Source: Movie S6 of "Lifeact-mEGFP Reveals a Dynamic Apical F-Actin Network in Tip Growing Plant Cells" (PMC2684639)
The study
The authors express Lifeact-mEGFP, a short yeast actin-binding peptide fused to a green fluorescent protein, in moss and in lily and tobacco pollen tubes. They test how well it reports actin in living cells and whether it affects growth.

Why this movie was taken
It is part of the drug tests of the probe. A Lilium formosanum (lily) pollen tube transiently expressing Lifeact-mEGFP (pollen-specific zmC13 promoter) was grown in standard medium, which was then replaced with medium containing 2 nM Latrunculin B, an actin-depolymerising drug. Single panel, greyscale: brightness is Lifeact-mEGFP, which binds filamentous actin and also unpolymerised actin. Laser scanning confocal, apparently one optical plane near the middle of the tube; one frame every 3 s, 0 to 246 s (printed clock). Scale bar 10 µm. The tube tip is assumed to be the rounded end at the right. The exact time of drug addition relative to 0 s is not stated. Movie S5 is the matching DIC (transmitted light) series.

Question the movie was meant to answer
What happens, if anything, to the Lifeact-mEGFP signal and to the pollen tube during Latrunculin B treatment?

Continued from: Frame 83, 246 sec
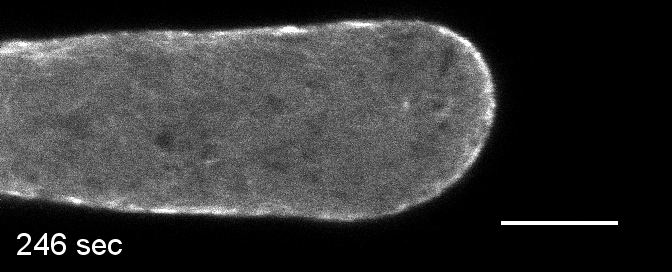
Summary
A lily pollen tube grows by delivering vesicles to its dome. Actin bundles carry the streaming, and in healthy tubes a fast-turning-over subapical fringe, starting 1–5 µm behind the apex, helps guide vesicles (PMC6321563). In the paper's growing lily tube without stated drug (Movie S3), cortical Lifeact-mEGFP peaks 10–12 µm along the cortex from the apex on both sides and is about three times weaker at the apex itself. Here that fringe is absent from 0 s onward, and the densest cortical actin lies at the apex and shoulders, where the S3 tube has least.

This apical layer changes on two time scales. It gathers and thins within seconds, but it also rises slowly: thin at 45 s, dense from about 72 to 165 s (about 1.7 times cytoplasmic signal), mostly as a domain that moves off the apex onto one shoulder and stays there for about 100 s. That domain collapses by 168–174 s, a patch at the apex then travels about 4 µm along the other flank (174–189 s), and the layer is thinnest at 210–240 s before partly recovering by 246 s. Local assembly probably continues, though sliding could contribute.

Behind the dome, bundles tangle (54 s), form loops (72 s) and rings (93, 105 s), fragment, and reappear. Some long strands reach the apical region (159, 189, 231 s). Organelles move unevenly, mostly at about 0.1–0.4 µm/s, and more of them stand still after about 195 s.

The apex creeps forward about 0.5 µm in 246 s (about 0.8 µm in the transmitted-light series). Debris around the tube shifts 0.15–0.5 µm the same way, so true elongation is probably no more than about 0.6 µm, or 0.15 µm/min. The S3 tube advances about 22 µm in 96 s, roughly a hundred times faster.

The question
The movie answers partly. In medium with 2 nM Latrunculin B, Lifeact-mEGFP still marks cortical actin and long filaments, but the subapical fringe is missing and cortical actin sits at the apex instead. The apical layer fluctuates without lasting loss: it ends near its starting density relative to the cytoplasm, whose own signal falls only about 8%. The tube hardly elongates, while organelle movement continues. This fits the known greater sensitivity of growth than of streaming to actin-destabilising drugs (PMC7744591), and suggests that the probe can report the disturbed array.

It cannot show the drug caused this: the fringe is already missing at 0 s, addition time is unknown, and there is no pre-treatment sequence or washout of this tube. Movie S3 is a different tube, recorded at lower resolution. Movie S5 shows this same tube and confirms the near-arrest, the moving organelles and the slower late phase. One plane may miss filaments.

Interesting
1. A dense actin domain holds one shoulder for about 100 s (60–165 s), collapses within about 10 s, and re-forms at the apex before travelling to the other flank, all without appreciable growth. While a second domain grew at 132–141 s the first did not shrink, which argues against simple competition for monomer at that time. The pattern is clear; the cause is uncertain. Photobleaching one shoulder would separate turnover from sliding, and imaging calcium or ROP activity alongside would test signalling.

2. The dome region is about 17 µm wide against 13 µm farther back. About 10 µm behind the apex it widens by about 0.6 µm while the apex advances by about 0.5 µm, and the shank does not widen; both light modes show the outline moving outward. Expansion therefore looks spread around the dome rather than focused at the apex. I am fairly confident of the widening, not of its link to the drug. Wall-labelled three-dimensional imaging before and after addition would test it.

3. Organelles enter the apical cytoplasm that is normally clear of them. Probe-excluding bodies come within 2–3 µm of the dome's edge at 45–51 s and lie there in clusters at 168–189 and 234–246 s; Movie S5 shows granules that close already at 0 s, so this is not a late development. Central organelles also move forward more often than rearward (for example 81–123 s), unlike the reverse-fountain flow of healthy tubes, in which the centre flows back (PMC7744591), although some move rearward (198–204 s). Fringe loss may remove both the barrier and the turning point. I am confident of the organelles' presence, moderately of the flow. Organelle markers with Lifeact, followed through treatment and washout, would test this.

